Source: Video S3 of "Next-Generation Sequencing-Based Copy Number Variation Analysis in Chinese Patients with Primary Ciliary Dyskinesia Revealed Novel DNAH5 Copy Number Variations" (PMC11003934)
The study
The authors look for DNA copy number changes in Chinese patients strongly suspected of having primary ciliary dyskinesia, an inherited disorder of cilia, whose routine exome sequencing was negative. They also examine the patients' nasal cilia by high-speed video, electron microscopy and immunofluorescence.

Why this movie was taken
It is most likely the healthy control against which the patients' videos are compared. This is inferred from file order, as the file has no descriptive caption. Human nasal tissue, collected with a Rhino-Probe and suspended in L-15 medium, is filmed live through a 63x oil objective with differential interference contrast. It is unstained and greyscale, with no fluorescent marker, in a single panel. The methods give 200 frames per second at 25 °C. The file has 98 frames; whether each is one camera frame is not stated, and there is no printed clock or scale bar.

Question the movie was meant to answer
Do the cilia of this nasal tissue move, and if so, how, and is the movement the same along the tissue edge?

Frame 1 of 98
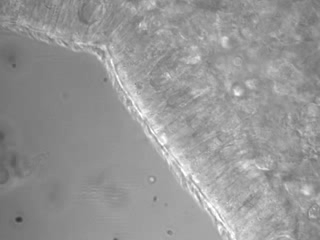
This is a piece of human nasal epithelium with its ciliated surface facing the medium. Tall columnar cells stand side by side, their lateral borders visible as fine striations running inward from the edge, and the sharp line along that edge marks their apical surfaces. Beyond it lies a narrow, continuous fringe of cilia, which follows the tissue on both sides of the bend.

In airway epithelium generally, each ciliated cell carries a couple of hundred motile cilia anchored by basal bodies. Dynein arms use ATP to slide the microtubule doublets of the 9+2 axoneme, and the structures linking the doublets turn sliding into bending. A fast, extended power stroke and a slower, curled recovery stroke, slightly phase-shifted between neighbours, then propel mucus. Primary ciliary dyskinesia damages this machinery, so the recording tests whether these cilia move, with what stroke, and how uniformly; this sample is probably the healthy reference.

Here the epithelium looks intact and the cilia are present along the visible edge. Many lie inclined close to the surface, with strands at differing angles, which could reflect different beat phases, but immotile cilia could also lie this way. A single instant cannot separate the two. Particles in the medium may later reveal flow.

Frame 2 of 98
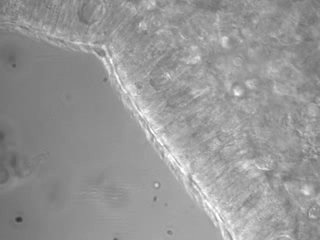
The cilia are moving. Between these two frames the fringe rearranges on both sides of the bend, with strands and gaps replaced by others at new positions and angles, while the columnar cells and their apical line stay in register. The change therefore lies in the cilia, not in tissue drift, which makes the immotile reading left open earlier unlikely for most of this edge. Dynein-driven bending is the probable cause. Two frames cannot distinguish power from recovery stroke, and with the frame interval uncertain, no beat frequency follows.

In the medium, a bright particle advances roughly parallel to the epithelium, away from the bend, and a fainter one farther out also shifts slightly. Several dark specks stay put, so they are probably stuck to glass or lie in the optics. Cilia-driven flow would explain the particle's course, but one step could also be drift or general fluid movement.

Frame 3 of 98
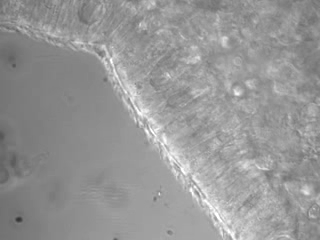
The cilia keep changing posture along the epithelium. In the previous frame many lay as long, smooth strands nearly parallel to the apical surface. Now the fringe has broken into short, angled tufts with separate tips and small gaps, most clearly on the long flank below the bend but also on the other side. The columnar cells stay in place, so this is again ciliary bending. Neighbouring groups are probably at different points of their cycles, as a phase-shifted beat would produce, but a travelling metachronal wave cannot be traced yet.

Many tips on the long flank lean away from the bend, and the bright particle takes a second step in that same direction, changing appearance as though it is tumbling or shifting in focus. Two consistent steps strengthen the case for directed flow, perhaps with the power stroke pointing that way, although bulk flow remains possible. Which cilia are in power or recovery stroke is still unresolved.

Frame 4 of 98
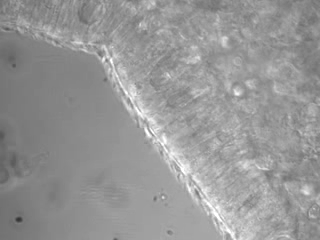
The cilia continue through their cycle, and neighbouring groups do not change in the same way. About midway down the long flank, a group that was a set of darker, narrow tips now forms a bright, compact tuft. Farther from the bend, a tuft with a blunt, bright tip has become a longer, slanted strand, with a dark gap between it and the apical surface. The fringe on the other side of the bend also rearranges, while the cell borders stay fixed. Such local differences fit dynein-driven bending at different phases from cell to cell. No crest can be followed from one group to the next, so metachronal order is still unproven, as is which groups are in power stroke.

The bright particle takes a third step away from the bend, now angled somewhat toward the epithelium, and gains a ring, probably from a change in focus or orientation. The nearby dark speck does not move with it. Persistent transport favours flow over random jitter, though its link to the cilia remains an inference.

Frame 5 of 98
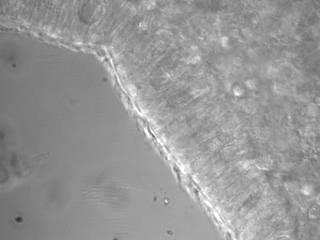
The cilia keep bending, and different groups again change by different amounts. Toward the far end of the long flank, short tufts with hooked tips have given way to a longer, darker strand slanting away from the bend, as if bundled cilia had straightened or swung into line. Nearer the bend, the bright tuft noted last time stays in place but lengthens and lies flatter, with a dark slit opening between it and the apical line. The gap farthest along barely changes. This unevenness fits cells at different beat phases, some probably near a slow turning point, but a group with a weaker beat could look the same over one step.

The bright particle takes a fourth step away from the bend, now nearly parallel to the epithelium. A fainter particle, about twice as far from the cilia, drifts the same general way but covers less than half the distance per frame. Shared direction favours fluid flow over independent jitter, and slower movement farther out is what flow driven from the ciliated surface would give, although two particles at unknown depths cannot exclude bulk flow.

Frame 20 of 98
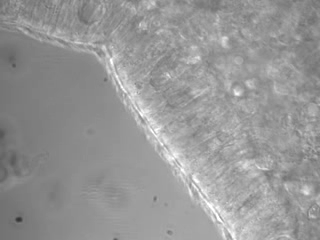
The cilia are still beating along both sides of the bend, and the columnar cells and apical line have not moved, so beating is sustained and the epithelium stays intact. On the long flank, tufts and gaps come back in a broadly similar arrangement every four to five frames. If each frame were 5 ms, that would mean about 43 Hz, well above the roughly 5 to 14 Hz reported for healthy nasal cilia (PMC7545929). The file has therefore probably dropped camera frames, and the repeat could be aliased, so I would not read a beat frequency in hertz from it. The paler, smoother fringe now is only a different phase.

Transport is clearer. The bright particle kept moving away from the bend, somewhat more slowly than at first, until it was carried out of view at about frame 16. The faint particle farther out has travelled steadily in nearly the same direction, at less than half that pace, while specks near the tissue stay fixed. Sustained, directed motion makes random jitter unlikely, and the slower outer particle fits cilia-driven flow, although bulk flow is not excluded.

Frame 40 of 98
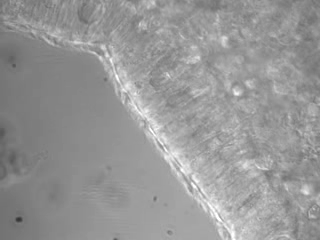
The epithelium sustains its ciliary beat without visible decline. The fringe keeps cycling between smooth, flattened strands and short, angled tufts on both sides of the bend, with no stretch of the long flank visibly falling still. The columnar cells keep their outlines, and no blebbing or shedding appears, so the tissue probably still supplies its dyneins with ATP. The two sides do not keep the same pace: the pattern repeats about every 4.6 frames on the long flank but only about every 5.8 frames on the other. Unless aliasing distorts this, the cells on the long flank beat roughly a quarter faster.

The cilia stay low and slanted in the sampled postures, with none clearly upright. The extended part of the stroke may be too brief to be caught, the beat plane may be oblique to the view, or the sweep may be shallow, so full amplitude cannot be judged.

The faint particle in the medium has travelled much farther away from the bend, roughly parallel to the long flank. This steady course over many beats supports cilia-driven transport, though the debris clump and specks stay put, probably attached, so they cannot exclude bulk flow.

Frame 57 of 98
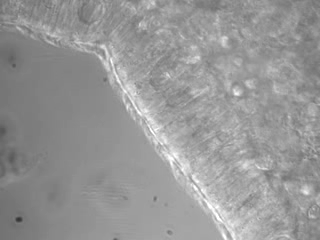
The epithelium is in the same working state as before: the cilia are still beating on both sides of the bend, and the columnar cells, their apical line and nearby rounded structures are unchanged. Tufts and slits still rearrange along the whole visible edge, so no silent patch has emerged. The outermost fringe bulges first at one place and then another, which fits cells beating out of phase. Over the beats seen so far, the pattern on the long flank tends to shift toward the bend, opposite to the drifting particles, by a little under one fringe-width per frame. This could be a short-range metachronal wave running against the flow, or the slow recovery sweep of individual cilia, and coarse sampling could reverse its apparent direction.

The faint particle has moved farther away from the bend, still roughly parallel to the long flank but edging outward. The tissue has not shifted meanwhile, which rules out stage drift. It travels several fringe-widths beyond the tips, so if the cilia drive it, they are not pushing it directly. At this small scale, viscous fluid dragged by the beating layer would probably carry it, although background flow could still contribute.

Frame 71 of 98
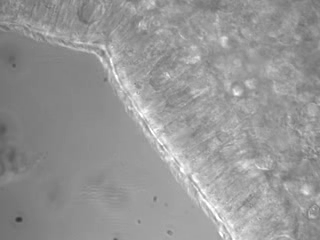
The epithelium remains in the same working state: its cilia are still beating on both sides of the bend, and the columnar cells and apical line are unchanged. Along the long flank the fringe still passes between slanted tufts, dark slits and smoother strands, then regains a similar arrangement after four to five frames. No visible stretch has fallen still or become persistently disordered, so the axonemes are probably still well supplied with ATP.

The faint particle has now passed the fixed speck that lies nearer the tissue, and looks more compact, probably because it has come closer to focus. It is slowly moving outward from the epithelium, and its pace has eased slightly as it does so, with no obvious back-and-forth. In ciliary flows generally, the oscillation of each stroke fades away from the tips, leaving a smoother net current that weakens with distance. That would fit here, but a change of depth or an uneven background flow could look the same, and aliased sampling could hide small oscillations.

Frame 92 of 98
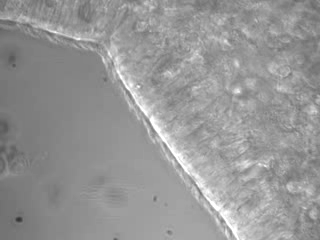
The cilia are still beating on both sides of the bend, now seen at a different depth in the same tissue. The focus changed over a few frames from about frame 80: internal rounded structures blurred or reversed contrast while keeping their places, and the debris clump sharpened into rings. The apical border's small offset and brighter, thicker outline are therefore probably the epithelium's sloping surface cut at another level, not cell contraction or damage. In this plane the fringe still alternates between slanted tufts and flatter strands, with no silent stretch, so motility is not confined to one optical layer.

Cilia lean toward the bend on one side and away from it on the other, the same direction along the surface. This hints at a shared beat axis, as planar-polarised basal bodies would give, though posture alone does not reveal the power stroke.

The faint particle kept drifting away from the bend until it left the field, just as the focus changed. Several fixed specks stay equally sharp despite refocusing, so they probably lie in the optics rather than in the sample.

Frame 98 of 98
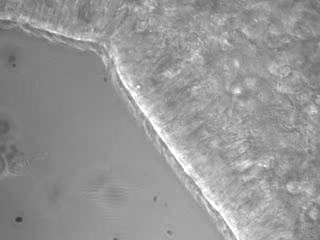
The epithelium ends the recording with its cilia still beating on both sides of the bend. Just below the bend, the narrow slanted strands have become a smoother, paler arc beyond the dark slit that this plane shows along the apical surface, while farther along the long flank separate angled tips remain. Neighbouring cells are therefore still at different beat phases. The columnar cells stay in register and the focal plane holds, so this change is ciliary bending rather than refocusing. The leaning strands keep the same direction along the surface, again consistent with a shared beat axis.

So the cilia of this tissue do move, and no visible stretch of the edge is immotile, but the two sides of the bend do not repeat at the same rate. This sustained, widespread motion fits working dynein motors and a healthy control, but it does not prove a normal stroke: some ciliary defects leave cilia beating with altered amplitude or pattern. Frequency in hertz and full stroke shape remain unresolved, the apparent shift of the pattern against the flow is only a hint of metachronal direction, and the particles' transport is consistent with cilia-driven flow without proving it.

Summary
This nasal epithelium keeps its cilia beating from frame 1 to frame 98. Known biology supplies the mechanism: ATP-driven dyneins slide axonemal doublets, linkages turn sliding into bending, and asymmetric strokes move fluid. The movie shows only the output. At frame 1 slanted strands line the columnar cells' apical surfaces; by frames 2 to 5 they rearrange into tufts and slits while the cells stay still, with neighbouring groups at different phases. Frames 20 to 71 show the same activity, repeating about every 4.6 frames on the long flank and about every 5.8 on the other side of the bend. Meanwhile two particles in the medium move along the tissue, away from the bend, until each leaves the field, near frames 16 and 81. From about frame 80 to 84 the focus shifts; the kymograph's jump in the apical border is therefore optical, and ciliary flicker continues in the new plane to the end. At 200 frames per second the file would span about 0.5 s, but the long flank would then beat at an implausible 43 Hz. If it beats at the 5 to 14 Hz reported for healthy nasal cilia (PMC7545929) and is not aliased, frames lie roughly 16 to 40 ms apart. Real times stay open.

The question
Largely answered for whether, partly for how. That the cilia move is clear: the fringe changes strongly in every frame against stationary cells. Movement is widespread: every position along both sides of the bend fluctuates well above the still medium, before and after refocusing, with no silent stretch. It is not identical everywhere: the long flank repeats about a quarter faster than the other side, in both the first and second half of the time before refocusing, unless aliasing distorts this. Amplitude along the edge was not measured. How they move is only partly visible: back-and-forth bending, low slanted postures and local phase differences, but no resolved power or recovery stroke. The movement fits a healthy control without proving normal beating.

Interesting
First, the particle nearer the cilia, about three fringe-widths out, travelled roughly twice to three times as far per frame as the one about five to seven widths out, and the outer one slowed by about a quarter as it drifted outward. Uniform bulk flow would not predict this; flow driven by the cilia would. Moderate to low confidence: two particles, unknown depths. Test with many tracer beads, before and after dynein inhibition.

Second, cilia lean the same way along the surface on both sides of the bend, matching the particles' direction, while the beat pattern tends to shift the opposite way. This could reflect planar-polarised basal bodies with a wave running against the power stroke, or simply slow recovery sweeps. Antiplectic waves are the usual picture for airways, but waves running with transport were measured in six animal tracheas (PMC8827335). Low confidence: the shift is coherent only over about one fringe-width and could be aliased. Test with the full-rate recording and basal-foot staining.

Third, no sampled posture is clearly upright. Extended strokes may be missed between frames or lie oblique to view, or amplitude may be small. Low confidence in any explanation. Test with side and top views at full rate, and at 37 °C.

